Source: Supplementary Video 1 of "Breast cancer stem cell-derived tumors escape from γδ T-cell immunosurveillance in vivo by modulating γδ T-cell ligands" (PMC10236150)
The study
The authors expand human γδ T cells from healthy donors' blood and test them against patient-derived triple-negative breast cancer stem cells, in culture and as tumours grown in the mammary fat pad of immunodeficient mice. Part of the work concerns how γδ T cells move in tumour tissue, with or without added MMP14, a membrane-anchored matrix protease.

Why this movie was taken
It is the untransduced condition (no added MMP14); a companion movie shows MMP14-expressing cells. γδ T cells labelled with CMFDA dye (green) were plated on a live, unfixed 350 µm vibratome slice of a BCSC5 xenograft tumour. EpCAM staining (blue) marks tumour cell regions; fibronectin staining (red) marks extracellular matrix-rich stroma. Single panel, shown as a Z-projection of confocal images (nine planes over 63 µm, about every 30 s, at 37°C). The printed clock runs from 0 to about 24 min 26 s over 50 frames. Scale bar 50 µm.

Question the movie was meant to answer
How do untransduced γδ T cells move in the tumour slice, and how does this relate to the tumour cell and stromal regions?

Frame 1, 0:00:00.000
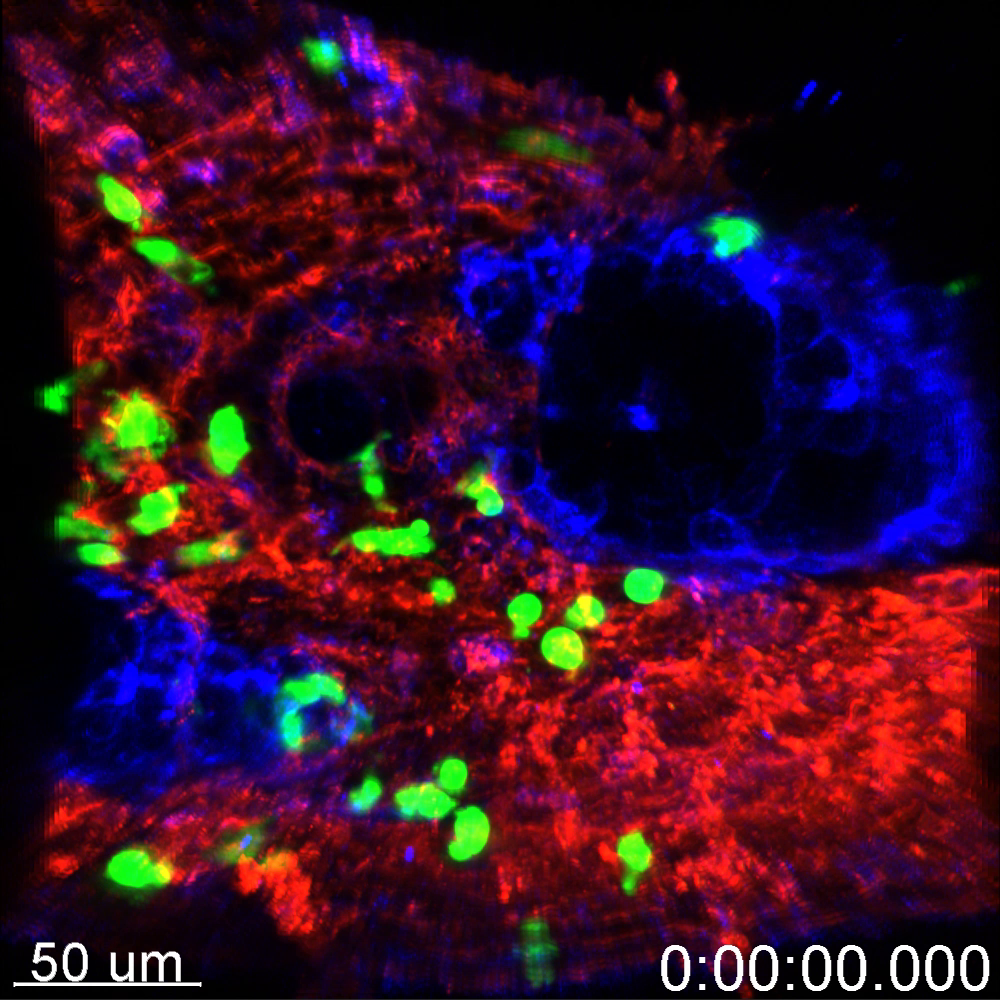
Human γδ T cells have settled on and perhaps into a living slice of breast tumour, and most now lie in the stroma rather than among the cancer cells. EpCAM outlines two tumour cell regions, a large nest with an unstained core (a lumen, dead tissue or poor antibody penetration are all possible) and a smaller nest across the stroma from it. Fibronectin fills the tissue between and around them, forming strands in places and dense patches in others.

T cells generally crawl through such matrix in an amoeboid way, driving an actin-rich front and contracting the rear with myosin, squeezing through gaps and following fibres with little need for proteolysis. Dense matrix can therefore guide them or hold them away from tumour nests. With no added MMP14, these cells show their baseline ability to cross it.

The CMFDA-labelled cells are already varied: several are elongated, suggesting polarised migration, while a cluster in the stroma below the large nest is rounded, perhaps paused or not yet attached. A few touch tumour borders, including one on the large nest's rim and labelled cells curving around a rounded structure at the smaller nest's edge. Because depth is projected, this overlap does not prove infiltration, and one frame cannot show movement.

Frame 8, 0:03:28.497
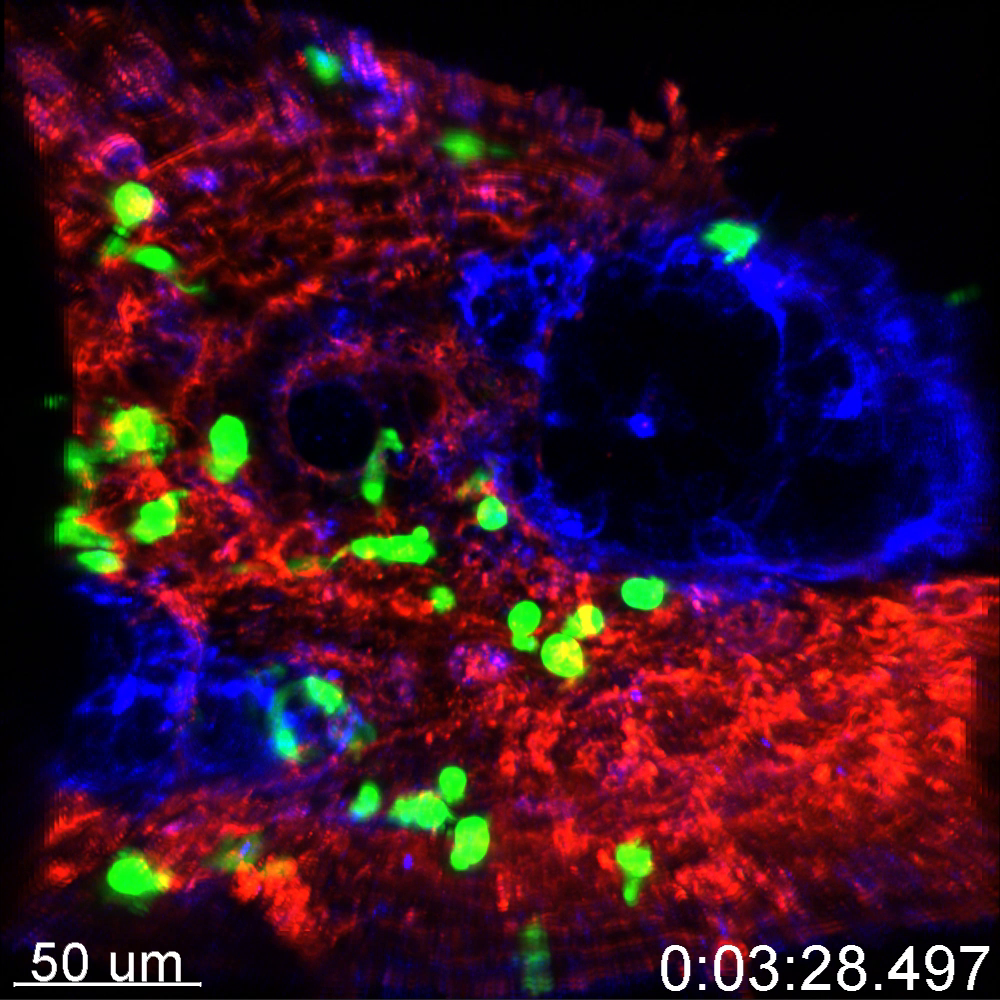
The γδ T cells have baseline motility without added MMP14, but only a few use it to travel, and these stay in the stroma. One in the fibronectin-strand region above the nests covers roughly 20 µm, about 6 µm/min, shortening to a compact body with a trailing tail. Another slides a similar distance along a fibronectin band between the nests, becoming thin and dim, probably by squeezing between fibres or going deeper. Such speeds fit amoeboid crawling through existing gaps, with little time to digest a path, though proteolysis is not measured here.

Most others change shape without getting far. The cell beside the round, fibronectin-lined space extends a bent process, while an elongated cell at the slice margin rounds up. The rounded cluster below the large nest stays together, so it is probably held in place rather than floating loose. The cells at both tumour borders remodel but remain there, with no clear entry into either nest.

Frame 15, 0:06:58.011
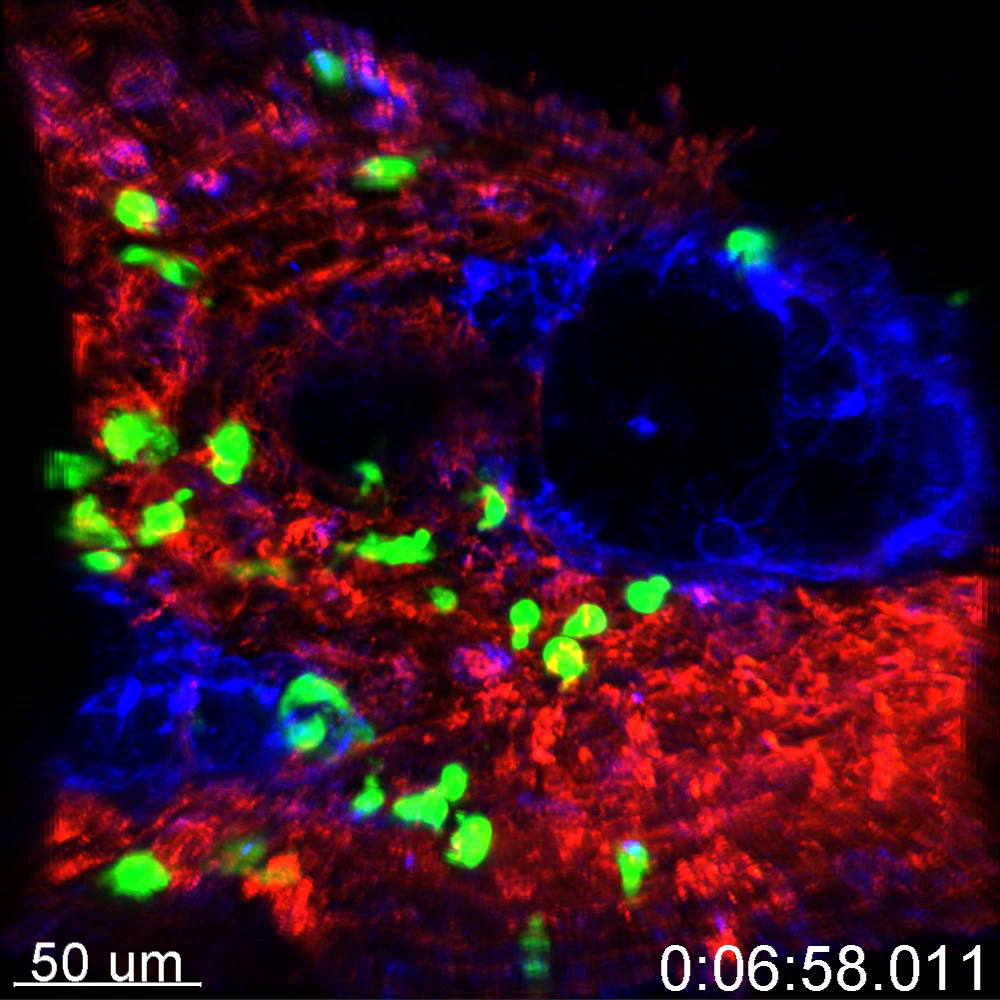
Travel is still the exception, and one of the two moving γδ T cells now turns back. The cell in the fibronectin strands above the nests covers another 20 µm or so, again near 6 µm/min. It thins and dims, then gathers into a brighter body, as expected if it squeezes through gaps and then pulls up its rear. The cell on the fibronectin band advances for about another minute until it is close to the elongated cell between the nests, puts out two branches, withdraws one and retreats along its own trail, its old tail becoming the new front. It has probably met an obstacle and repolarised.

At the stromal edge on the far side of the strands, another cell keeps a fine process ahead while its bulk first shifts backward, then flows into that process. This is probably a probing front waiting for the nucleus to clear a narrow pore, so much shape change yields little travel.

The cell beside the round space shrinks to a small remnant, more likely leaving the imaged depth than dying. The rounded cluster hardly moves. At the smaller nest's edge, labelled cells thicken around the rounded structure, suggesting sustained contact; the large-nest rim cell shifts only a few micrometres. Neither shows clear entry.

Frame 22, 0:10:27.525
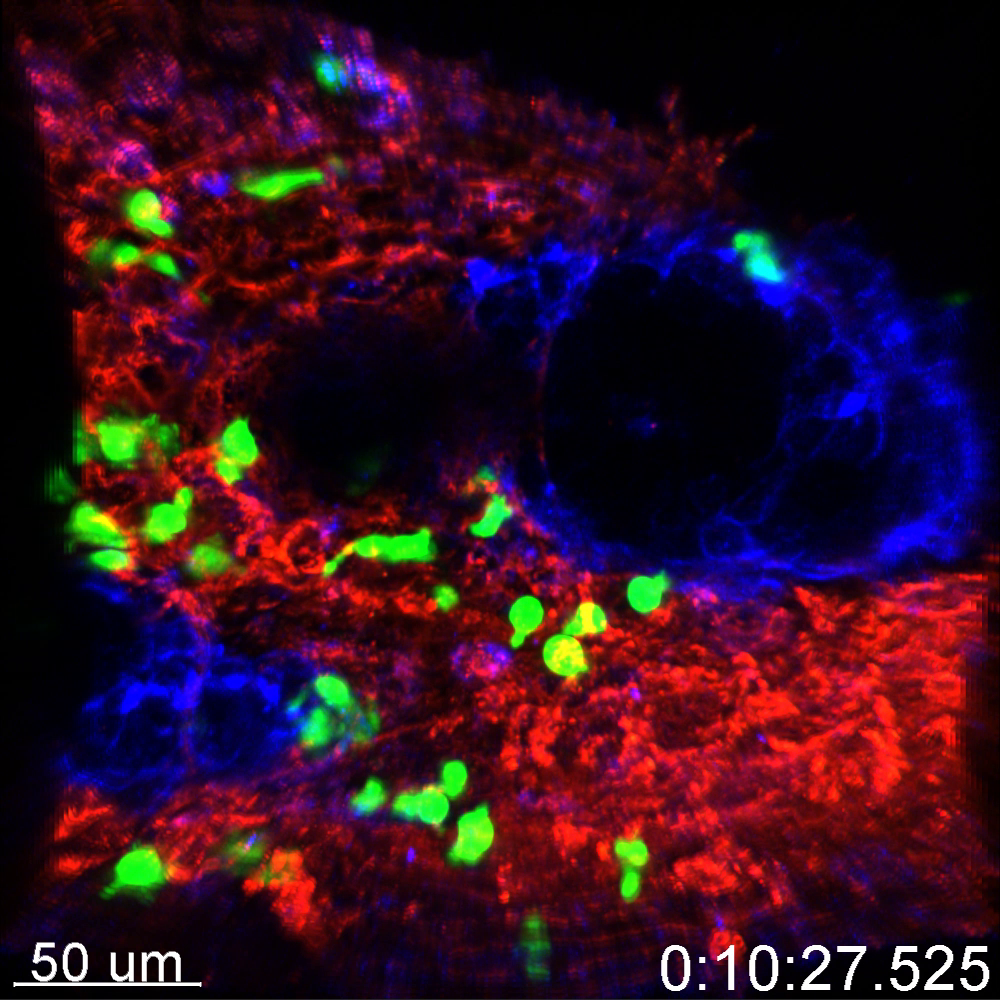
Migration is still limited to a few γδ T cells. The traveller in the fibronectin strands is slightly faster, covering almost 30 µm at about 8 µm/min. It stretches from a compact body into a spindle aligned with the strands, probably using them as guidance with little resistance from matrix pores. The cell on the fibronectin band continues its retreat by roughly 14 µm, gathering into a rounder, still dim body close to where it began, so its whole excursion gains almost no ground.

Elsewhere, the cell at the stromal edge becomes lobed and dumbbell-like, and another below the stromal cluster forms two lobes, probably as cell bodies pass through constrictions. The elongated cell between the nests thickens its process without moving its bulk. The large-nest rim cell stretches into overlap with EpCAM, a possible first step inward, though projection cannot establish entry. At the smaller nest, the ring of labelled cells opens and gathers into two compact bodies, so T cells no longer encircle the rounded structure but still touch the nest's edge.

The cell at the round space nearly vanishes as the fibronectin around it loses almost half its signal while the dense stroma keeps its own. Slice drift in depth may therefore explain its fading better than active departure.

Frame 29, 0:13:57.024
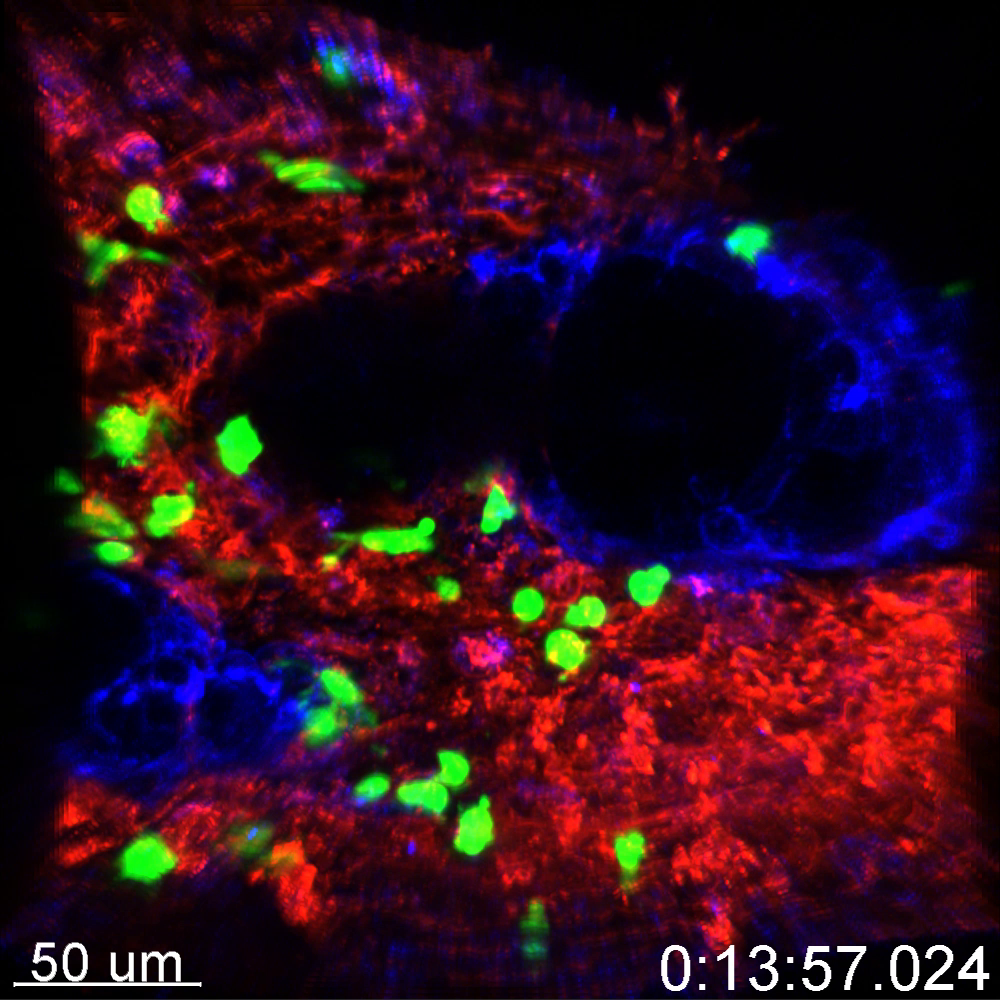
The travelling γδ T cell reverses. It stalls for about half a minute soon after 10:27, then heads back along the same fibronectin strands, covering about 8 µm near 3 µm/min. It probably met tighter matrix or lost its front and repolarised. In human ovarian tumour slices, CD8 T cells likewise migrate back and forth along confining matrix, with short pauses at the turns (PMC4600956).

Several other cells pull in protrusions without moving their bodies. The rim cell of the large nest draws back the part overlapping EpCAM and becomes compact on the border, so the possible first step inward was more likely probing. The elongated cell between the nests thins its long process, leaving a bright speck at the old tip, while a round, bleb-like knob forms at its opposite end. In the rounded stromal cluster, a cell loses its tail but stays put. At the smaller nest, contact continues and a faint labelled arc appears on the nest side around 12:27, then weakens, without clear entry.

The dim cell on the fibronectin band fades further after a short shift. The fibronectin lining the round space fades too, leaving one dark area continuous with the large nest's core, so drift of the slice in depth is a likely cause.

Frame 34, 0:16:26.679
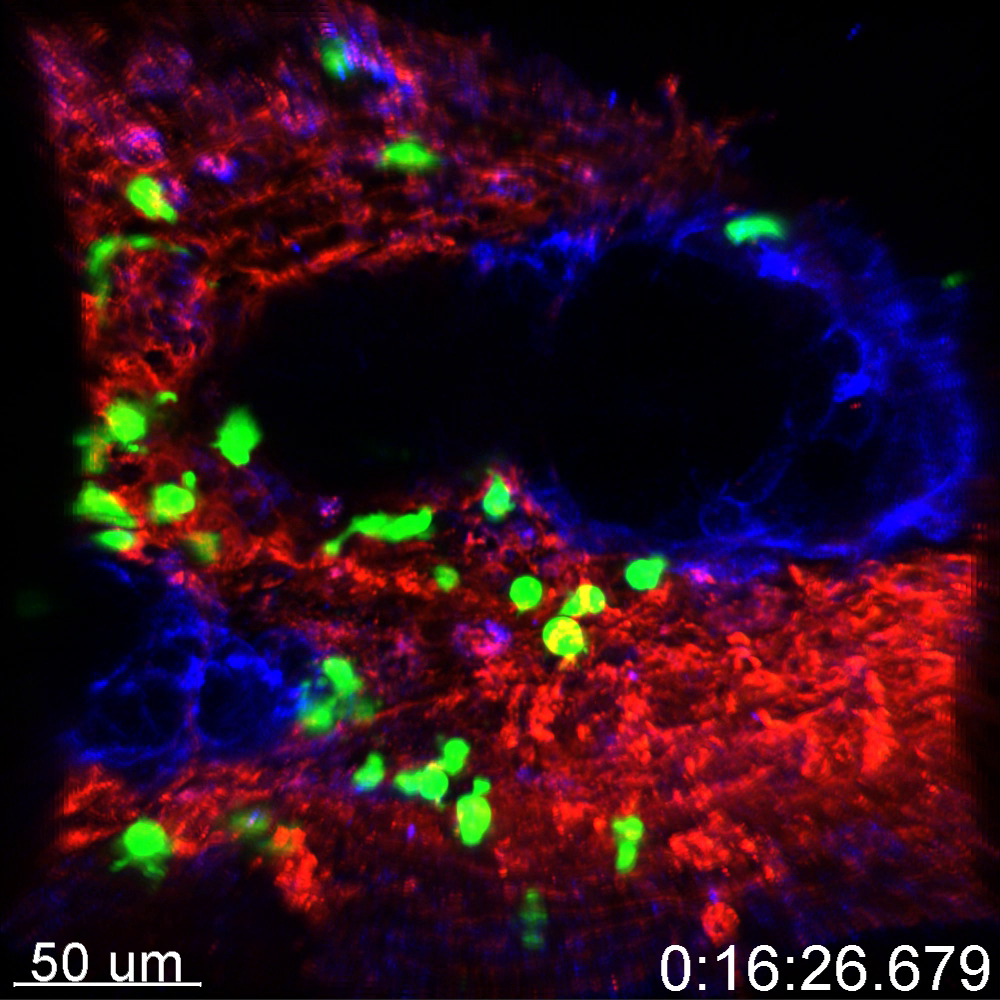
The travelling γδ T cell accelerates on its return, so its slowdown was a turn rather than a lasting arrest. After creeping for roughly another half minute, it glides steadily back along the fibronectin strands, covering about 25 µm, near 12 µm/min, faster than on the way out, then shortens into a compact spindle. This fits amoeboid crawling, probably with actin flow now set up at the opposite end and myosin contraction retrieving the new rear. The strands thus carry the cell equally well in either direction.

The dim cell on the fibronectin band gathers into a brighter, rounder body after a short shift, weakening the idea that it had left the imaged depth.

Other cells keep probing. The elongated cell between the nests reabsorbs its bleb-like knob while its opposite process thickens again, with little net travel. At the stromal edge, a cell flattens around the fibronectin-rich round structure. The large-nest rim cell spreads along the border rather than inward, and contact at the smaller nest persists, still without clear entry at either.

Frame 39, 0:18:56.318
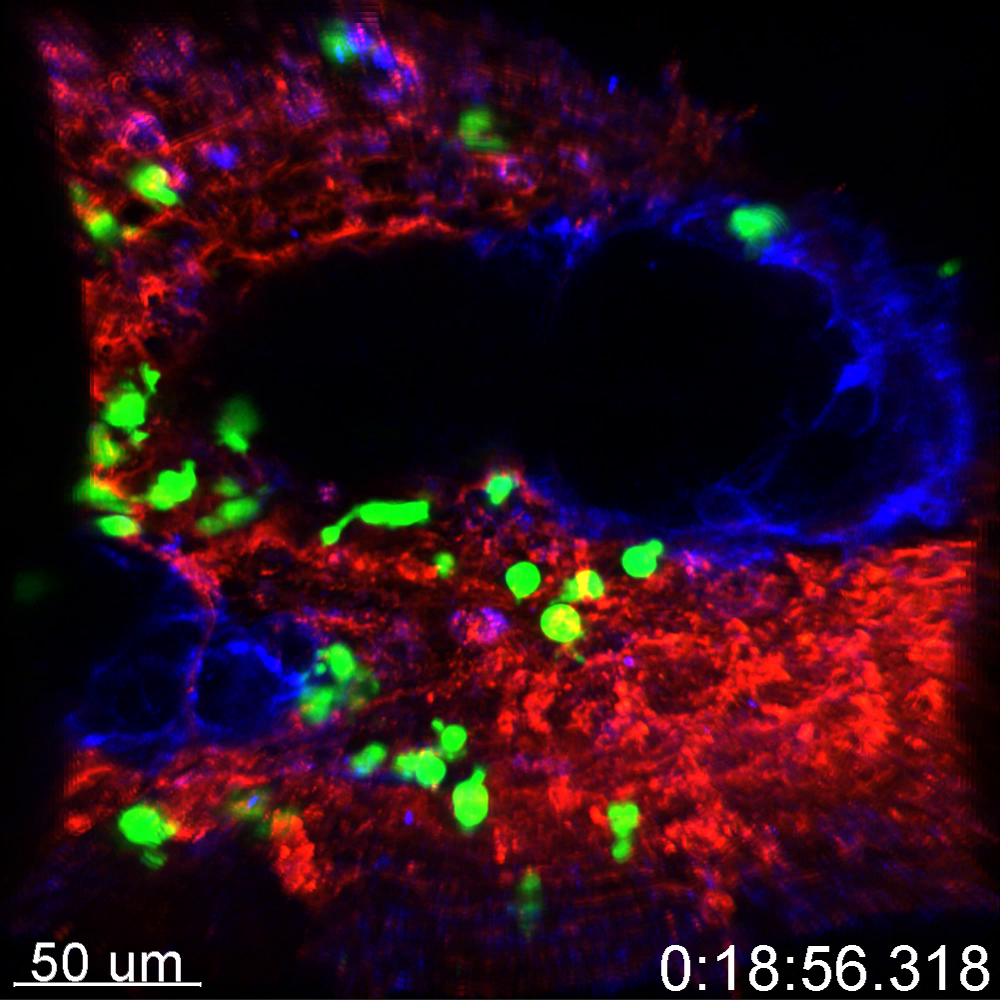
The travelling γδ T cell keeps returning along the fibronectin strands, then nearly stalls. It covers about 20 µm, fastest around 10 µm/min, before its spindle gives way to a dimmer, lobed body in the last minute. It is probably repolarising or being slowed by matrix. EpCAM and fibronectin patterns also change here, so tissue drift in depth could explain the dimming.

The dim cell on the fibronectin band, where the nests lie closest, moves again. It stretches, brightens and takes on a two-lobed shape over roughly 8 µm, as if passing an obstacle. At the stromal edge, the cell curved around the round structure loses its arc within about a minute and becomes compact, suggesting release of a spread contact.

The elongated cell between the nests draws one process into a thin tether with a bulbous end, probably still anchored, with little net travel. At the smaller nest, small labelled specks stand out between the contacting T cells and the EpCAM border, perhaps blebs or shed fragments; they do not report killing. The rim cell rounds up on the large nest's border, and neither nest shows clear entry.

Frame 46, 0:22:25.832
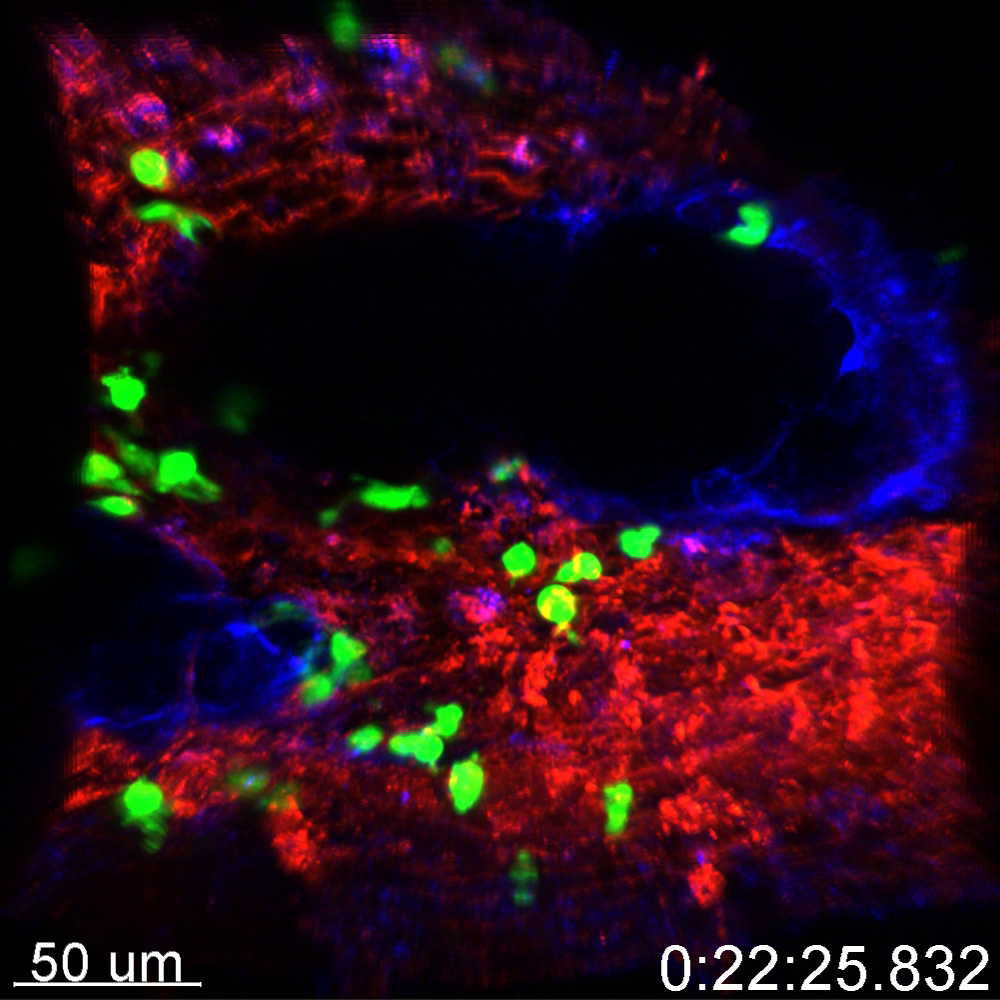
Two γδ T cells that had been probing now move through stroma, while contact changes again at the smaller nest. The cell at the stromal edge stretches from a compact body into a branched spindle and advances about 20 µm along the fibronectin toward the large nest, near 6 µm/min. This retraces ground it had given up earlier, so it is local searching more than new progress. The two-lobed cell where the nests lie closest folds onto a bright neighbour within about two minutes. A trailing piece stays visible on the side it came from, so this looks like contact rather than passage. The original traveller leaves the strands and shifts roughly 12 µm toward the outer edge, elongating and fading, probably going deeper or leaving with tissue drift.

At the smaller nest, a thin labelled arc reappears around 20:30 and strengthens along an EpCAM-bordered dark space beside the compact T cells. It may be a process spreading over tumour cells, or a cell carried into the imaged depth. The large-nest rim cell curls into a crescent. Neither proves entry.

The tissue itself slides about 5 µm, carrying the rounded cluster and the tethered cell, whose bulb stays put relative to the matrix. That supports anchorage.

